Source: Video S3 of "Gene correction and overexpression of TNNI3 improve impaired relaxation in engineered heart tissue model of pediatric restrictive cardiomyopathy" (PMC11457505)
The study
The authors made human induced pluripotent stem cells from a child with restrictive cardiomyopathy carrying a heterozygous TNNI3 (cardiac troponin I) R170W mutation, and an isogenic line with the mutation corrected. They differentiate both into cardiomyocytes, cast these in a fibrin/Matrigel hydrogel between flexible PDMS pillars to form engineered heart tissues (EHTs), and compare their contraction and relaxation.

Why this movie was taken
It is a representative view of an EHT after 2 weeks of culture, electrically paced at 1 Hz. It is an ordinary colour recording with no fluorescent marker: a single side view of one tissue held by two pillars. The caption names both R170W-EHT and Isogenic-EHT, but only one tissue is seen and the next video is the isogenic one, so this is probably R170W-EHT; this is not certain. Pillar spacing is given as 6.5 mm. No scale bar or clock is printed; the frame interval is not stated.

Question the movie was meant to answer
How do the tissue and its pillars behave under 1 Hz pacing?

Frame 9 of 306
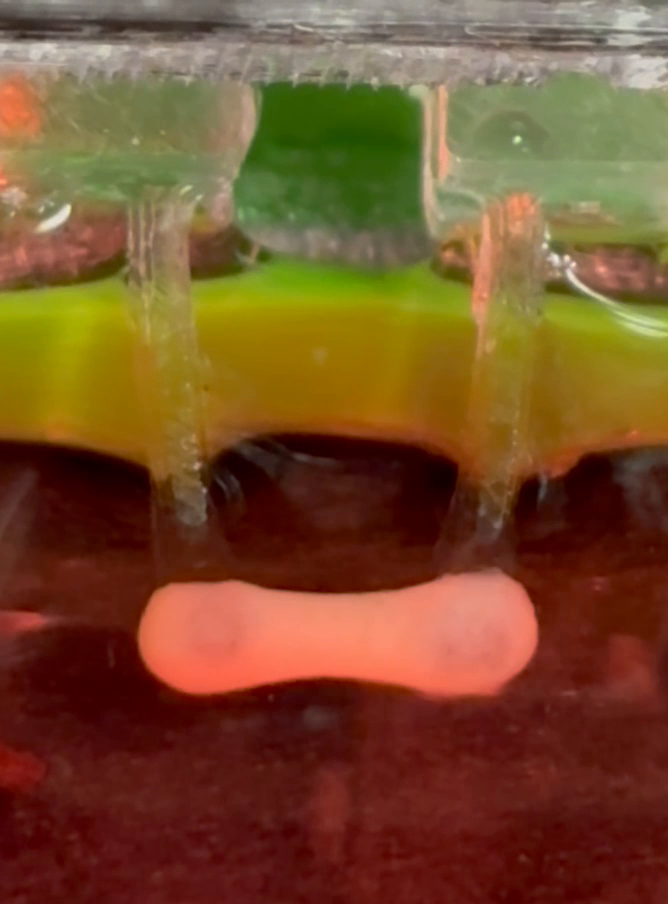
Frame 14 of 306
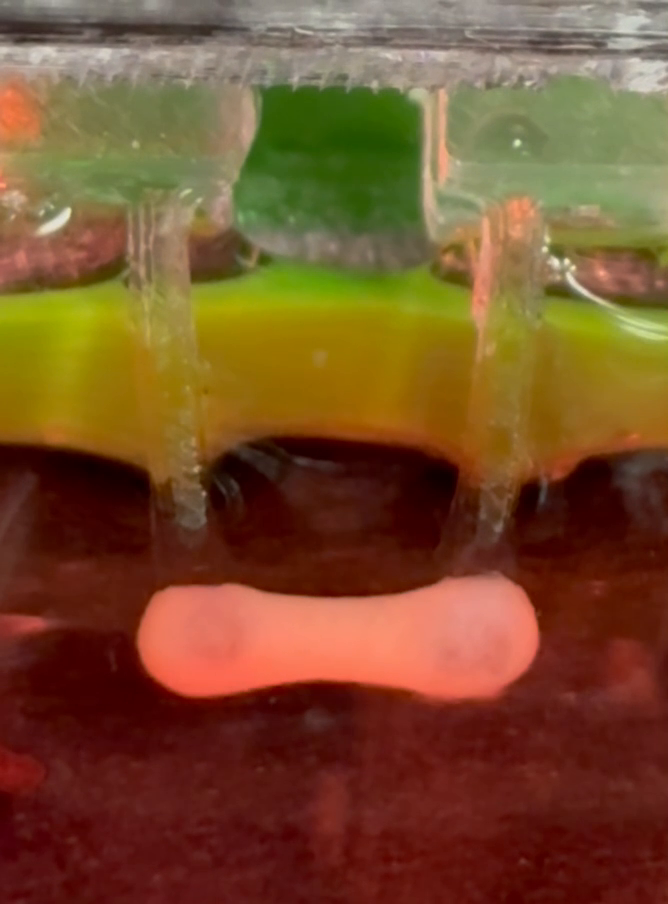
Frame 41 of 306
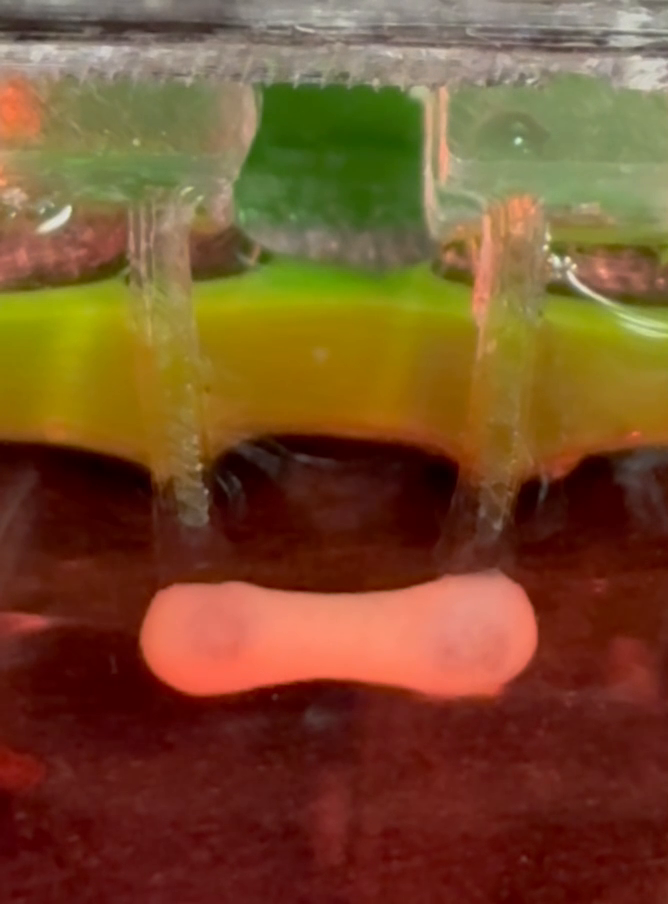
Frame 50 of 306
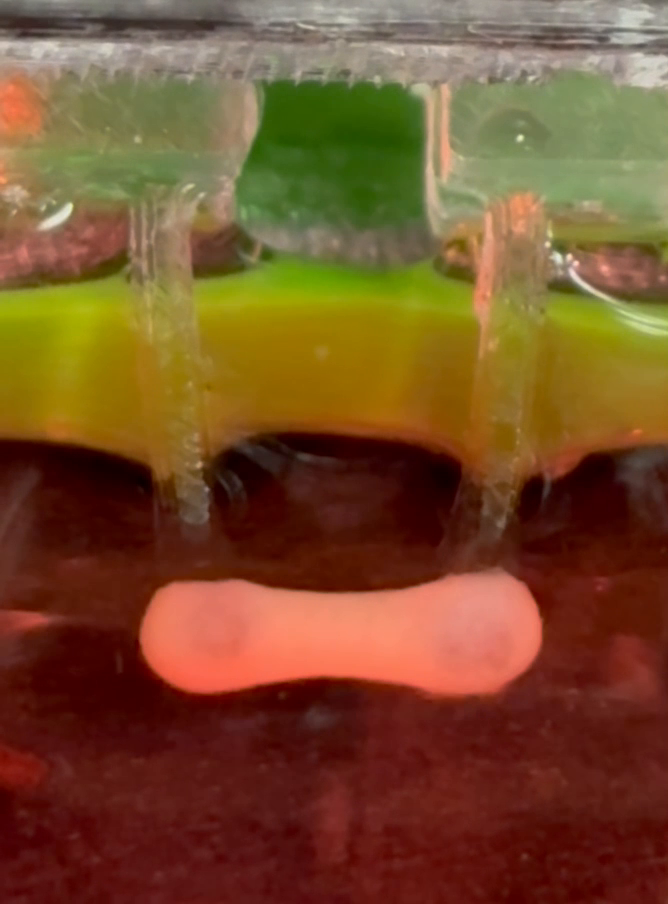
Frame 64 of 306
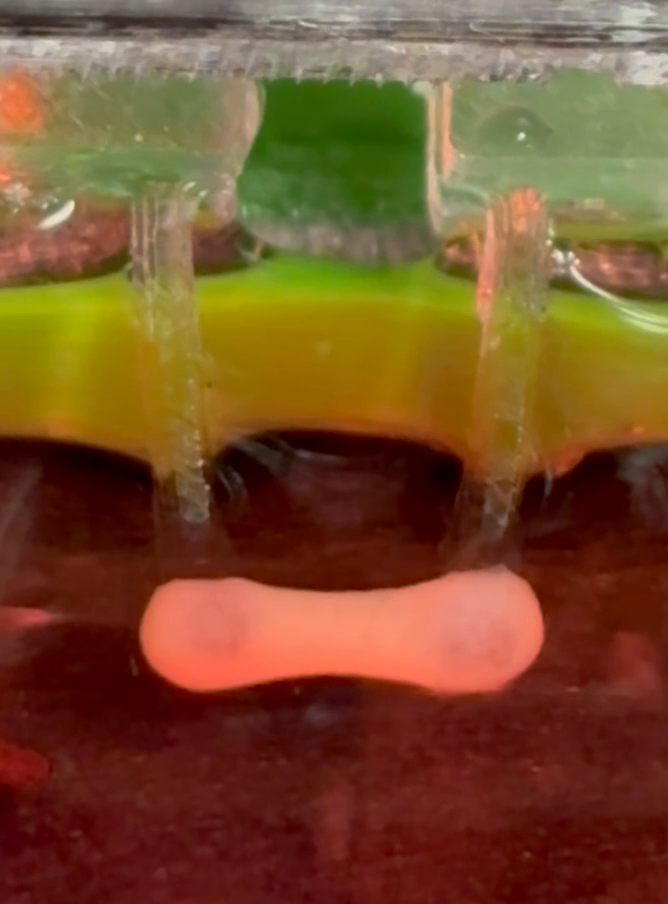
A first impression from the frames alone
Beat strength varies about threefold on a steady cycle, as if a second, slower rhythm adds to the first. Seen in the frames, using the measurements in the notes: nine complete contractions shorten the strip by about 2.8, 1.3, 2.0, 1.9, 1.6, 1.3, 3.2, 1.0 and 2.5%, and no beat of the roughly 30-frame cycle is missing. The first three values (2.8, 1.3, 2.0) resemble the last three (3.2, 1.0, 2.5), six beats later. Simple alternans fails in the middle of the movie (2.0, 1.9, 1.6, 1.3). Inference: a slower component of roughly 44 frames would return to nearly the same phase after four of its cycles, close to six beats, which fits this repeat. An exact 3:2 lock would repeat every three beats, and this does not happen. A group of cardiomyocytes that is not captured and beats at its own rate, mechanically in series or parallel with paced cells, is one candidate. Uneven calcium release and intermittent capture are others. The variation is not known to be caused by R170W.

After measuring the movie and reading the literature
Paced heart strip beats unevenly, mostly mid-strip
In one lab-grown heart strip paced once a second, nine beats in a row vary almost threefold in strength, because the middle of the strip thickens strongly on some pulses and barely on others while one end answers all ten pulses fairly evenly.

The cause is untested: there is no stimulus trace, calcium signal, unpaced record or second tissue with this behaviour. What follows describes one strip and nine complete beats.

The strip contracts once in every 1 Hz cycle, yet its beats range from 1.0 to 2.9 % shortening, much as the first reader said. Hand shake does not explain it. The non-paced movement appears in both lower pillars (r = 0.99) and not in the background. The isogenic strip filmed in the same way beats evenly, and so do three other movies of other views or preparations: 0 of 4 repeat it.

The new information is where the unevenness sits. Muscle thickens as it shortens. Near the right pillar, thickness peaks in ten of ten cycles with less than twofold variation, and one rhythm explains 92 % of it. In the middle it also peaks in ten of ten cycles, but heights range from 0.2 to 2.2 px and one rhythm explains only about 40 %. So the middle does not visibly skip; it responds very weakly in three of ten. Pillar support may contribute to the regular right end, although the left end, also beside a pillar, is less regular (68 %). The isogenic movie gives no usable right-end control.

A second, slower clock is only partly supported. A strict 45.7-frame rhythm leaves 11 % of the width variance, extra contractions at fixed timing leave 7 %, and freely timed ones leave 2.5 %. In that last model five of eight pulses are followed by an extra contraction. Its delay shortens with rest, slope -0.43 over five delays, between a free clock (-1) and a fixed follower (0). One inconsistency: of three pulses arriving 12-13 frames after an event, one was followed by another and two were not. The trace nearly repeats after six beats (r = 0.985), but fewer than two such periods were filmed and shorter lags also correlate at about 0.8. A weakly captured local focus, Wenckebach-like block and local alternans all remain open.

The paper's text, Figs 3-5 and supplement do not report it. The nearest opened paper shows N:M entrainment in hiPSC cardiomyocyte spheroids; EHTs that beat spontaneously at 0.5-0.8 Hz are known, as are regional asynchrony measures. What is left as new is a possible within-strip case in one tissue of probable R170W genotype. It says nothing about the mutation. Whole-strip calcium imaging with the stimulus trace, at several voltages and with pacing off, would decide.

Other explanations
1) Independent second clock of ~44 frames (first reader's lead): mean interval fits; strict periodicity does not (R2 0.887) and delay slope is not -1; 10 %. 2) Local alternans or uneven calcium release in the middle: for it, even beats are mostly larger (except beat 6, which is smaller than beat 5), thickness peaks occur in 10 of 10 cycles, and fixed-timing extra contractions reach R2 0.93; against it, freely timed ones reach 0.976 with a similar number of parameters; about 20 %. 3) Whole-tissue size variation: right end varies less than twofold while the middle varies about tenfold; 8 %. 4) Camera, zoom or refraction: contradicted by background, holder and pillars; <2 %. 5) Passive stretch of the middle by the end: the middle thickens, not thins, when total shortening is larger; 3 %. 6) Pillar support makes the right end look regular: the left end near its pillar is less regular (R2 0.68), but S4 gives no clean right-end control (0.26), so not excluded; 15 %. 7) An R170W effect: no evidence; one tissue of probable identity, and the R170W pillar movie S5 is regular. Percentages are judgements and the rivals overlap.

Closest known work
Nearest: PMC12900431 (opened, passages): periodically stimulated hiPSC-CM spheroids show repeating N:M entrainment explained by phase resetting, applied to modulated parasystole. Same: incompletely captured human iPSC cardiomyocytes. Differs: separate spheroids and action potentials. Left as new: a possible within-strip version, seen as contraction, in one tissue. PMC8828044 (opened, passages): human EHTs beat spontaneously at 0.5-0.8 Hz (the ~45-frame mean is ~0.66 Hz if 30 frames = 1 s) and are dyssynchronous under one-ended pacing, while field pacing synchronised them, which speaks against expecting regional failure here. PMC13492994 (opened, passages): regional asynchrony of strain in microbundles is already quantified. PMC13093569 (opened by keyword): related EHT study, nothing relevant in the passages returned. PMC7077804 (abstract only): R170W and calcium sensitivity.

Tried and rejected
Camera motion, shake and zoom. Strictly regular second rhythm, 1-3 harmonics. One beat shape scaled up and down (the 60- and 75-frame kernels are ill-conditioned). A 180-frame periodic fit gave R2 0.99 but with 27 parameters; 90 frames gave 0.91 with 15. First S4 width trace failed through camera drift, replaced by mask-based measurements that detect clear even beats. Event fits on local thickness at 0.28-0.36 and 0.3-0.5 shifted individual times by up to about 5 frames (9 at the record edge), and the fit at 0.4-0.6 converged to an implausible solution, so event times rest mainly on total width. My earlier wording that half the tissue skips beats was withdrawn because middle thickness peaks occur in 10 of 10 cycles.

